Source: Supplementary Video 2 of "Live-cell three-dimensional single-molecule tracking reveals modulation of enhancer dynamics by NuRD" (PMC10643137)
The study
The authors track single molecules of the NuRD chromatin-remodelling complex in 3D in living mouse embryonic stem cells, with and without the linking subunit MBD3, to ask how the complex binds chromatin and affects its motion.

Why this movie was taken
It is raw data for one field of view, a single plane through several cells. CHD4, NuRD's remodelling subunit, carries a HaloTag sparsely labelled with the dye JF549 (shown in grey). The cells appear to be the Mbd3 wild-type line; the caption does not say. A double-helix point spread function microscope records each fluorophore as two puncta: their midpoint gives x, y and the angle between them gives z, over a slice about 4 µm deep. Excitation is continuous at 561 nm. Exposure is 500 ms, chosen so that freely diffusing molecules blur out; a companion movie uses 20 ms. Single panel, no clock; many frames in the file are repeats, so time per file frame is uncertain. Scale bar 10 µm.

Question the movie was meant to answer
How do individual labelled CHD4 molecules appear, move and persist at this exposure?

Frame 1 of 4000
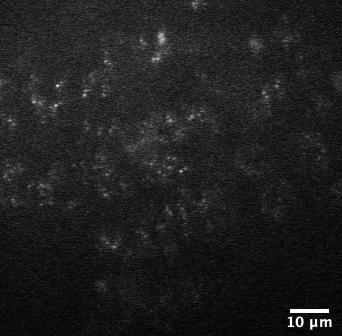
CHD4 molecules are captured here inside a group of living mouse embryonic stem cells, and those that stay nearly still through the 500 ms exposure are the ones that stand out. From other work, CHD4 is NuRD's ATPase and uses ATP to slide nucleosomes. MBD3 links it to a second module carrying the deacetylases HDAC1/2, so the intact complex can both remodel nucleosomes and remove acetyl groups at enhancers and promoters. CHD4 is expected to alternate between diffusing through the nucleus and binding chromatin. A bound molecule should jiggle with the chromatin fibre, so its track reports chromatin motion as well as residence.

At this first moment, many CHD4 molecules already appear slow or immobile, giving compact puncta. Several come as close pairs, the two lobes of one fluorophore, so spots should not be counted as molecules. They gather in patches about the size of nuclei, with dim gaps between, though no nuclear marker confirms the borders. The diffuse haze in some patches probably combines fast-diffusing CHD4 with molecules outside the focal slice; the few large, bright blobs are too broad for single molecules in focus and remain unidentified. One frame cannot show how long binding lasts, and later disappearance could mean unbinding, bleaching or leaving the slice.

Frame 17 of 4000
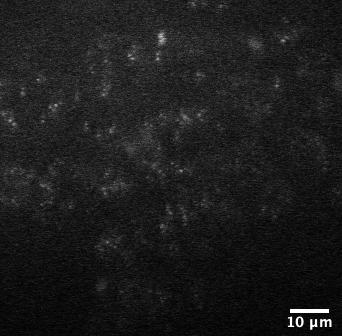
CHD4 is already turning over in these nuclei, and the bound, in-focus population is shrinking: about a fifth of the detectable puncta are lost on balance. The interval is probably about 8 s, because clocked close-up clips of this field run at one 0.5 s exposure per file frame. Several of the sharpest puncta in the cell at the left are gone, yet a neighbouring one persists in nearly the same place, as do a few elsewhere. That persistence fits CHD4 held on chromatin across several exposures, though a new arrival nearby could mimic it. The rapid net loss under continuous excitation probably includes bleaching as well as unbinding.

New puncta also appear in other patches. Bleaching cannot create these, so they probably reflect diffusing CHD4 binding chromatin, molecules entering the slice, or dyes recovering from a dark state. Beneath the brightest blob, a side-by-side lobe pair has given way to a stacked one. A roughly quarter-turn implies a depth change of micrometres, too large for chromatin jiggling, so a different molecule is likelier.

The broad blobs and central haze stay in place, as expected if they are not single bound molecules.

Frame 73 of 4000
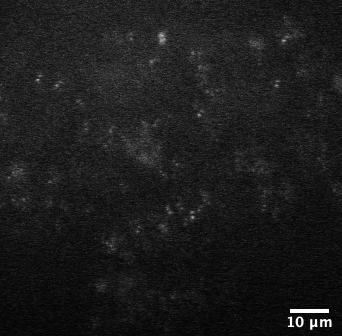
CHD4 seems to bind for a wide range of times: some molecules hold their place for the whole interval, about 28 s at one exposure per frame, while others last only part of it. The stacked pair beneath the brightest blob stays put for a while and then vanishes, which fits the earlier idea that it was a newly arrived, temporarily held molecule. The pair beside it, farther left, brightens and is also lost. By contrast, a lobe pair in the upper right keeps both its position and its nearly upright angle, so that molecule hardly changes in x, y or depth, as expected for CHD4 tethered to slowly moving chromatin. Serial rebinding at one site, or dye stuck outside a nucleus, could look the same.

Losses still outweigh arrivals: the number of detectable puncta is now roughly three-fifths of that at the start, an early fall that bleaching probably helps to drive. New puncta still appear, including a bright pair in the lower central patch and a lasting one in the upper left, so the labelled pool is reduced but not exhausted. The central haze persists while puncta around it come and go, probably reflecting mobile or out-of-focus CHD4.

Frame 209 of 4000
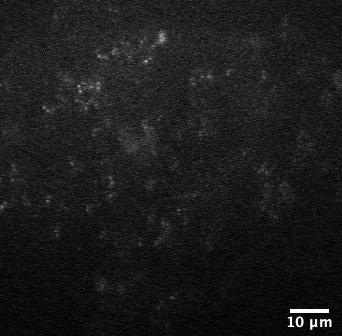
CHD4 keeps exchanging on chromatin, and even the steadier molecules now come to an end. The upright lobe pair in the upper right, present since the start, holds its place for the first part of the interval, then disappears, so its stay was finite at roughly 60 s, though unbinding and bleaching look the same here. Beside the central haze, another molecule arrives, stays put, and is lost. A third, beneath the brightest blob, keeps nearly the same position over the second half and is still present, as expected for CHD4 held on chromatin.

Late in the interval, several puncta appear together in an upper-left patch about 7 µm across, plausibly part of one nucleus. Near-simultaneous binding by separate molecules is possible, but so is the nucleus shifting into the slice; nothing here shows cooperative recruitment.

The central haze persists but changes outline, as a shifting mobile or out-of-focus CHD4 population would. The brightest blob stays fixed, unlike the CHD4 puncta.

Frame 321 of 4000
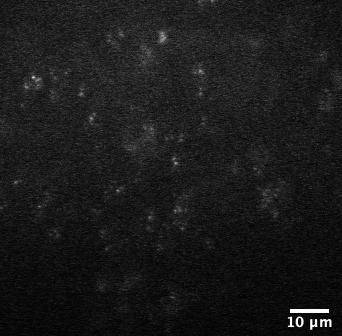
CHD4 molecules are leaving the bound, in-focus population one by one rather than as a group. The crowded upper-left patch thins over successive exposures until almost none of its puncta remain, then a few new ones appear in the same area. Such staggered loss and re-entry weakens the idea that a whole nucleus shifted through the slice, and fits separate molecules unbinding or bleaching while others bind.

The molecule beneath the brightest blob stays through the first third or so, then gives way to diffuse haze, probably mobile or out-of-focus CHD4. At the upper edge of the central haze, a compact signal brightens, holds for most of the interval and fades. Its irregular shape suggests several overlapping molecules, so it cannot be read as one residence time.

Toward the right, a nucleus-sized patch keeps its haze while the puncta within it change, as expected if bound and mobile CHD4 share a nucleus. Fresh puncta, including a tight group at the far left, show that labelled CHD4 is still available.

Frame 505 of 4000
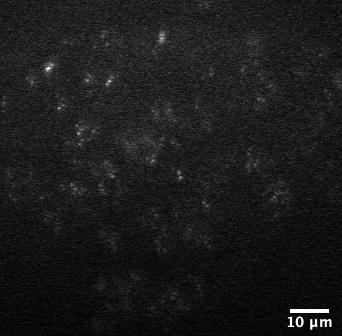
CHD4 binding continues as overlapping stays of different lengths, and the bound population in the left-hand cells is replaced rather than steadily run down. Up and to the right of the central haze, one molecule appears early, holds nearly the same place through most of the interval, roughly 55 s, and is then lost. A second just below it is lost sooner. In the upper-left patch, another keeps its place and tilt for about 35 s late in the interval while its neighbours come and go. Such stillness over many successive exposures fits chromatin-held CHD4, although unbinding and bleaching would end each track in the same way.

Around that last molecule, the tight group breaks up, leaves a few scattered puncta, and the area then refills. Near the end a bright tilted pair arrives and becomes an elongated, very bright signal, probably more than one molecule; a cluster left of the central haze is also new. The refilling probably draws on labelled CHD4 that was diffusing or outside the slice, but does not show preferred binding sites.

The right-hand patch keeps its haze while its puncta change, strengthening the view that bound and mobile CHD4 share a nucleus.

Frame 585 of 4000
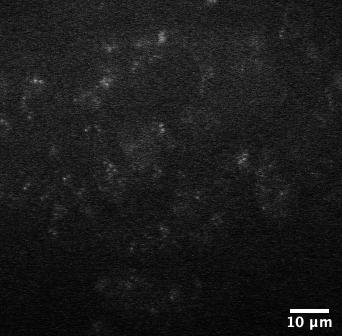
CHD4 binding keeps passing from one set of molecules to another, with short and long stays side by side. The very bright signal at the upper left shows at least three lobes in a row before shrinking and disappearing early, so it was probably two close molecules that bound near one another and ended within seconds. The cluster left of the central haze changes arrangement and thins to a few dim puncta, as expected if its members leave or bleach separately.

At the upper right edge of the central haze, an upright pair appears at about mid-interval and is still there at the end. Extra signals crowd it for a time, so one chromatin-held CHD4 molecule is plausible but not certain.

Beneath the brightest blob, a string of puncta forms and fades, while the neighbouring patch to its lower left gains haze and faint streaks. Those streaks could be CHD4 moving slowly enough to smear within an exposure, or merely overlapping lobes. A late bright group beside the right-hand patch shows that labelled CHD4 is still available there too.

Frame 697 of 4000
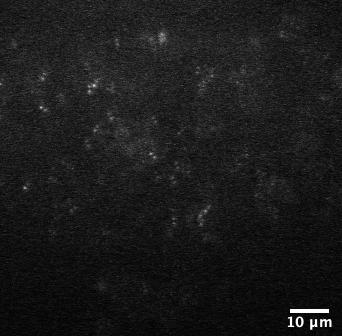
CHD4 molecules in the left-hand cells now give some of the clearest long stays so far, beside others that soon end. In the upper left, around mid-interval, several lobe pairs form a curved chain about 16 µm long; at least three keep their places together for 20 s or more, so these are separate held molecules and not one moving CHD4. The chain borders a region almost free of puncta, so it may follow the edge of a cell or nucleus, though no marker shows one. Left of and above the central haze, an upright lobe pair also keeps its place and angle to the end, and a tilted pair nearer the haze is similarly steady. Little change in x, y or depth is what chromatin-held CHD4 should show, though rebinding at one site would look alike.

Other molecules leave sooner: the upright pair at the haze's upper right edge is lost early, and two pairs near the brightest blob come and go at different times. An upper-left pair vanishes, then signal reappears close by, which could be the same dye recovering or another molecule arriving.

The group beside the right-hand patch reduces to one upright pair that lasts to about mid-interval, while a string of puncta newly appears in the lower central patch.

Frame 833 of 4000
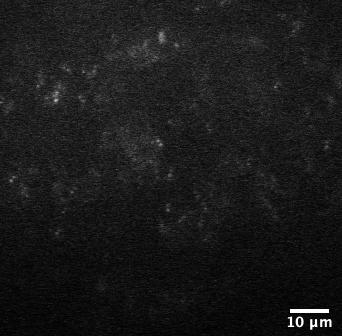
CHD4 molecules in the upper-left cells now show several long stays side by side, each ending independently. The two steady pairs I picked out earlier, left of and beside the central haze, are lost early. New ones then settle: an upright pair in the upper-left patch appears in the first half and keeps its place and angle to the end, while a second, about 4 µm away, joins later and is gone by the end. A tilted pair to their right and an upright one in the lower-left patch also hold still for much of the interval, then go.

Because one molecule stays while its near neighbour disappears, drift of the whole nucleus is an unlikely cause, leaving unbinding or bleaching. The neighbours' shared stillness fits CHD4 held on slowly moving chromatin.

The lower central string breaks up into a few dim puncta. Beneath the brightest blob, short-lived puncta give way to broad haze, probably mobile or out-of-focus CHD4.

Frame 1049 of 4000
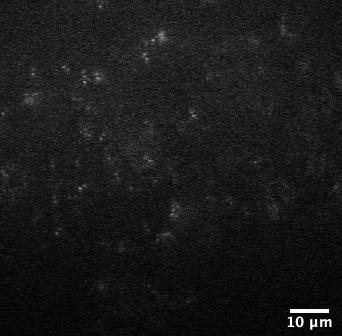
CHD4 molecules in the left-hand cells now include several very persistent ones, while their neighbours turn over. In the upper left, a faint tilted lobe pair keeps its place and angle through the whole interval. The bright upright pair below it holds for about half, dims and is lost, leaving haze nearby. The tilted pair at the upper right edge of the central haze stays until late, then goes. These unmatched endings again favour separate unbinding or bleaching, and the steady angles show little motion in depth, as expected for CHD4 on chromatin. A dim punctum in the lower-left patch never moves either, so dye stuck to something immobile must be considered there.

Between the haze and the right-hand cells, bright pairs appear and vanish at different spots, suggesting shorter binding. The broad haze beneath the brightest blob clears early, and a separate pair appears there by the end, consistent with a mobile pool that shifts in and out of focus. New puncta also join the lower central patch.

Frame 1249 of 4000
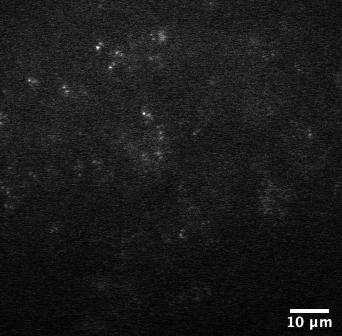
CHD4 molecules in the left-hand cells have largely been replaced again, and one of the longest stays now ends. The faint tilted pair in the upper left holds for roughly the first third and then goes, so even this molecule was either released or bleached. Left of and above the central haze, an upright pair arrives by mid-interval, keeps its place and angle for about a third of the interval, and is lost before the end, as expected for CHD4 transiently held on chromatin.

At the upper edge of the central haze, a tilted pair appears, disappears, then a similar one returns within about 1 µm. That could be a dye recovering from a dark state, the same CHD4 rebinding, or another molecule arriving nearby.

By the end, several crisp new pairs occupy the upper-left cells. Their differing angles place them at different depths, which argues for separate molecules, and their brightness shows that labelled CHD4 is not exhausted. The right-hand patch keeps its haze.

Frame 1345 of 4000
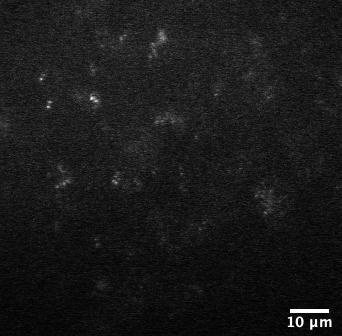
CHD4 molecules again change over in the upper-left cells: the crisp pairs there are mostly lost early, singly or by separate endings too close in time to order, and a new set settles. One tilted pair is clear by about a third of the way through and keeps its place and angle to the end; a second, upright pair joins about 7 µm away late on. Below and left of the central haze, another upright pair is similarly steady until its neighbourhood crowds. Each fits chromatin-held CHD4, or repeated rebinding at one site.

In the lower central patch a pair stays fixed for more than half the interval, then goes, while one nearer the haze is bright only briefly, so long and short stays still coexist.

A haze with faint puncta forms in an upper-left cell, clears, and is followed by a bright, compact signal nearby. Diffusing CHD4 becoming bound is possible, but no capture is seen. The dim arc that appears above the haze is probably several overlapping or slowly moving molecules.

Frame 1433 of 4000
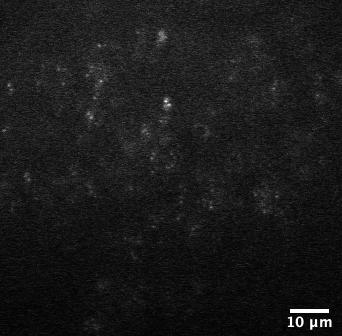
CHD4 molecules in the upper-left cells hand over again, and the replacements are mostly separate molecules rather than old ones that moved. The bright compact signal there is lost almost at once, and a tilted pair then appears about 6 µm below it, too far for chromatin jiggling. This pair holds its place and angle until past mid-interval. A pair with nearly the opposite tilt then replaces it 2–3 µm away, again more likely another molecule at a different depth. Of the two pairs farther left, the tilted one goes first and the upright one lasts longer, as separate unbinding or bleaching predicts.

Other stays are longer: a dim pair in the lower-left patch stays for about two-thirds of the interval, and a spot at the far left edge almost throughout, though stuck dye could mimic either.

The dim arc above the haze breaks up early, which favours several short-lived molecules. Haze with puncta builds in an upper-left cell, probably mobile and bound CHD4 together. A bright new pair near the former arc, seen only at the end, shows the labelled pool is not exhausted.

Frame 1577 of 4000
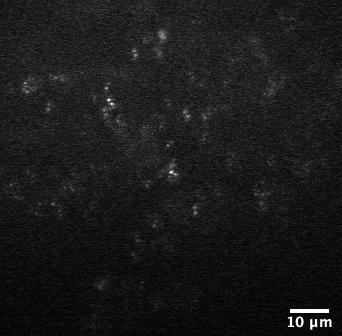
CHD4 molecules show both brief and lasting stays again, and the bright pair near the former arc turns out to be brief. It keeps its angle at first, then dims and is lost in the first third, as does the tilted pair in an upper-left cell. A fainter pair takes hold about 4 µm away, probably another molecule, and also goes.

Two stays are longer. The far-left upright pair holds nearly to the end, then gives way to a loose group of puncta a few micrometres away. A small signal at the upper right of the central haze appears early and never moves, as expected for chromatin-held CHD4, though serial rebinding would match.

Below the haze, streaky signal builds and clears before a bright, irregular cluster appears; mobile CHD4 could have bound, but no capture is seen. Late on, a tilted pair settles beside a faint trail in the upper left, showing that labelled CHD4 remains available.

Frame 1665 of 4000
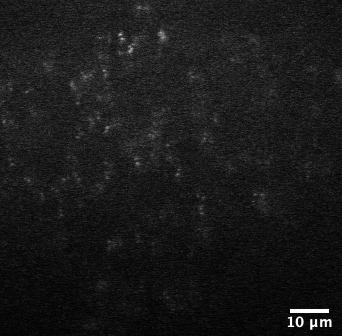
CHD4 binding in the upper-left cells now shows a long stay and its end. The tilted pair keeps its place and angle for nearly the whole interval, then is lost, as expected for chromatin-held CHD4 until it unbinds or bleaches; counting its late arrival in the previous interval, it stayed about 55 s. The faint trail beside it resolves partly into puncta that hold position, so several bound or rebinding molecules look likelier than one moving molecule. Signal just below the pair goes at about the same time, so a local shift out of focus is possible; however, a dimmer upright pair about 7 µm above survives, which argues against the whole area leaving the slice.

Other stays are short: the bright cluster below the central haze is lost early, and pairs at the far left and toward the right last only part of the interval. The small signal at the haze's upper right, steady for about 60 s, drops abruptly in the first quarter. A fall within a few seconds fits one molecule unbinding or bleaching, and only weak, intermittent signal follows at that site, perhaps blinking or another CHD4. Late arrivals left of the brightest blob show that labelled CHD4 is still available.

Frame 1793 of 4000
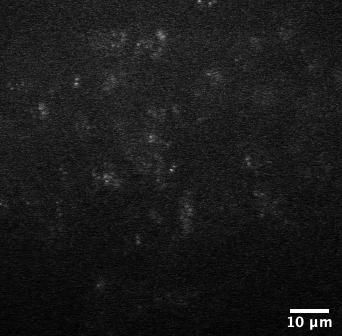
CHD4 molecules that had just arrived left of the brightest blob now show how unequal neighbouring stays can be. The tilted pair is lost early, while the upright pair only about 4 µm away keeps its place and angle for nearly the whole interval, then gives way to haze with faint puncta. The long stay fits chromatin-held CHD4; the haze is probably mobile or out-of-focus CHD4, but it does not show that this molecule was released rather than bleached.

Above and right of the central haze, a tight ring of puncta forms after mid-interval and soon dims. A compact signal just below it holds its place to the end, so brief crowding and steadier binding coexist there.

In the lower central patch, a pair persists past mid-interval and goes. Another, dimmer pair lower down keeps its site throughout, as long-held CHD4, rebinding or stuck dye would. By the end, a streaky haze about 10 µm long lies beside the first pair's old site, perhaps several slowly moving CHD4 molecules, though overlapping lobes could look the same. The right-hand patch still has haze, but only about two-thirds as strong as near frame 1345, so its mobile or in-slice CHD4 has declined.

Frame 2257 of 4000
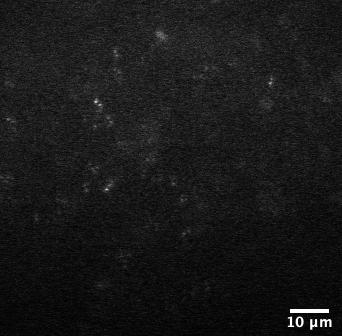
CHD4 molecules continue to replace one another, and in the upper-left cells binding briefly becomes crowded before scattering. After the upright pair there is lost early, new pairs appear, and by mid-interval four lobe pairs line up over about 14 µm. Their discrete shapes and differing angles suggest separate molecules at different depths, perhaps following a nuclear edge, rather than one moving CHD4. Most are then lost together or nearly so. A bright tilted pair ends the interval within about 1 µm of an earlier, similarly angled one; its absence in between fits dye blinking, CHD4 rebinding or a new arrival.

Elsewhere, the compact signal above the central haze and a pair in the lower central patch stay put early, then go. Puncta gather at the haze's lower edge around mid-interval and thin out. The haze itself has weakened to roughly half its early strength, and haze in the right-hand patch dips to about half around mid-interval, so the diffuse CHD4 signal is shrinking too, through bleaching or loss from the slice. The lower central streak clears early, so it was no lasting structure. A fresh upright pair in the upper right shows that labelled CHD4 remains available.

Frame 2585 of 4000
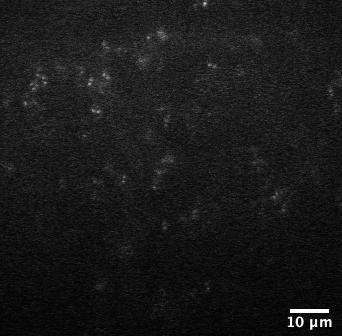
CHD4's visible bound population falls briefly, then recovers, most clearly in the upper-left cells. The bright tilted pair there is lost early and, after a short crowded spell, only a few faint puncta remain across the field. New lobe pairs then fill much the same patch. The brightest blob stays in place through this dip, which gives no sign of gross focal drift but cannot exclude a small one, so chance gaps between separate binding events are the simplest reading.

The central haze does not recover. It fades to about a quarter of its early strength, so it was a dwindling pool, lost through bleaching or by leaving the slice, rather than one kept full by exchange. Haze in the right-hand patch instead strengthens again, which bleaching alone cannot explain; fresh mobile CHD4 or a change in that nucleus's depth could.

In the refilled upper-left patch, one tilted pair holds its place for part of the second half before crowding obscures it. By the end, a compact group at the far left and a nearly horizontal pair below are new, probably other molecules. In the right-hand patch, a tilted pair settles near mid-interval and stays about 100 s, to the end, as expected for CHD4 held on chromatin.

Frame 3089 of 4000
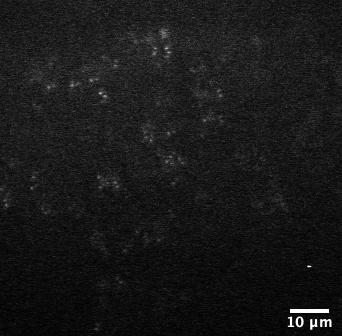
CHD4 binding is still turning over in the upper-left cells, with another lull and recovery. At the far left, a lobe pair occupies nearly the same site through the first third, then goes; its angle shifts somewhat, so successive molecules are as plausible as one chromatin-held CHD4. The nearly horizontal pair nearby disappears, then an upright one appears in almost the same x, y position. That quarter-turn implies a different depth, so a second molecule is likelier than rebinding at the same site.

Around mid-interval, a bright streak of lobes 3–4 µm long, probably overlapping molecules, is lost and leaves mainly haze. Two parallel upright pairs follow, probably separate CHD4 molecules at similar depth, before a string of pairs replaces them. It resembles the earlier line, but sharing a nuclear edge remains a guess.

The right-hand tilted pair ends early, though its haze persists. New pairs beneath the brightest blob show that labelled CHD4 remains; the lone sharp flash at the lower right lacks two lobes and is probably a detector artefact.

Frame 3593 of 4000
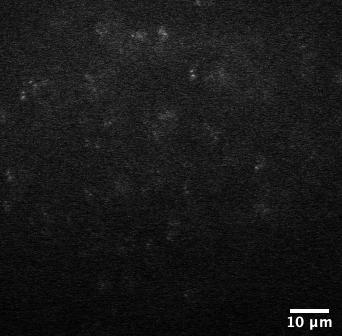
CHD4 in these nuclei shows one clear long stay against otherwise rapid replacement. The upper-left string is lost almost at once, as are the pairs beneath the brightest blob, while the blob itself remains. Above and right of the central haze's site, a slightly tilted pair appears early and keeps its place and nearly its angle past mid-interval, about 160 s, as expected for CHD4 held on chromatin, though serial rebinding would match. It then disappears and another pair appears 3–4 µm away, too far for chromatin jiggling and so probably a separate molecule.

In the upper-left cells, after a sparse spell, bright pairs arrive late; two of them, well apart, hold still for roughly 15–20 s each and vanish, leaving mostly haze. A fainter pair farther right brightens in place and survives to the end.

Fewer sharp pairs remain than at the start of the interval, and the wider trend is down: detectable puncta now number about a third of those in the first frame and half of those soon after it. Even the fixed bright blobs have dimmed, so bleaching probably drives much of this, with a slow focus change a lesser possibility.

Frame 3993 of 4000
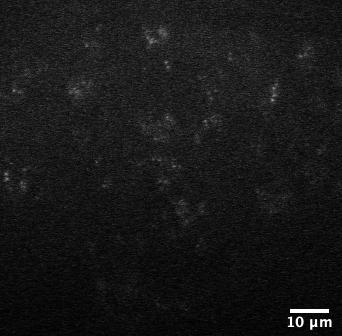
CHD4 binding recovers partly once more, so labelled molecules are still available at the end of the movie, but well below the starting number: detectable puncta rise late to about two-thirds of the level reached after the first half-minute, and remain under half of the first frame. The label is therefore depleted, probably by bleaching, without being exhausted. The pairs in the upper-left cells are lost early and that area becomes sparse. By mid-interval and after, lobe pairs with differing angles occupy it again, probably separate molecules at different depths. They then thin out, leaving mainly a patch of haze with faint puncta, probably mobile or out-of-focus CHD4.

Some stays last longer. In the lower-left patch, an upright pair keeps its place for about 60 s from near mid-interval, then goes. Late on, another at the far left and an elongated upright signal toward the right both hold position to the end. Such stillness fits chromatin-held CHD4 or serial rebinding, though the right-hand signal has too many lobes over about 5 µm to be one molecule.

A diagonal string of faint puncta crosses the right-hand cells briefly; several short-lived molecules are likelier than one moving CHD4. The brightest blob stays fixed throughout.

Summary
CHD4, NuRD's remodelling ATPase, is known from other work to alternate between diffusing through the nucleus and binding chromatin. Here, CHD4 molecules that stay nearly still during an exposure appear as lobe pairs, while haze probably combines mobile and out-of-focus molecules. Puncta occupy nucleus-sized patches and are repeatedly replaced. Clocked close-up clips of this same field match the file at one 0.5 s exposure per frame wherever they overlap (near 135–235, 410–510 and 1980–2080), so the movie probably lasts about 33 min. Some molecules go within seconds; others keep place and angle for tens of seconds (1548–1660, about 55 s) or longer (820–1128 and 3137–3459, each about 150–160 s). Neighbours often end separately, favouring individual unbinding or bleaching over whole-nucleus movement. Replacement is incomplete: detectable puncta fall by about two-fifths in the first 30 s and then slowly to about a third of the first frame by 3593, with a partial late recovery at 3993. Fixed blobs dim as well, so bleaching probably depletes the label without exhausting it.

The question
The movie answers partly. Appearance is clear: single CHD4 molecules show as two lobes with differing angles, hence differing depths, although crowding often hides individuals (frames 1, 505, 1249). Motion is clear only qualitatively: the steadiest pairs scarcely change position or angle, as chromatin-held CHD4 should (820–1128, 1548–1660, 3137–3459). Visible persistence runs from a few seconds to more than two minutes at some sites, but these are not residence times, because unbinding, bleaching, blinking, depth loss and rebinding are not separated. Nor does the movie measure diffusion or show capture. With no MBD3-deficient cells shown, it cannot test MBD3's role.

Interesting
First, CHD4 signal sometimes reappears within about 1 µm of a lost pair (1049–1249, 1793–2257). This could mean local rebinding, dye blinking or chance arrival; confidence in rebinding is low. Compare fixed cells and a stably bound HaloTag-histone, and test for excess returns over chance.

Second, upper-left lobe pairs form lines again and again (near 561–589, 631–673, 2010, 2451–2479 and 3088). In 631–673 several pairs in the line hold still together over about 16 µm, beside a region with few puncta. CHD4 might bind along a nuclear edge, or the line might simply trace where labelled cells end. I am fairly sure several molecules are involved, but the edge is a guess. Add DNA and lamin markers and test alignment in 3D.

Third, two hazes behave differently. The central one fades to about a fifth of its early strength and is almost gone by about 2700. The right-hand one dims to about half near 2000 and recovers by about 2500, with crisp pairs at some times (1345) and few at others (1249). The first could be a bleaching or out-of-focus pool; the second cannot be bleaching alone, so mobile CHD4 may refill it or that nucleus may move in depth. Track nuclear depth with a DNA marker while measuring the bound and diffuse fractions.

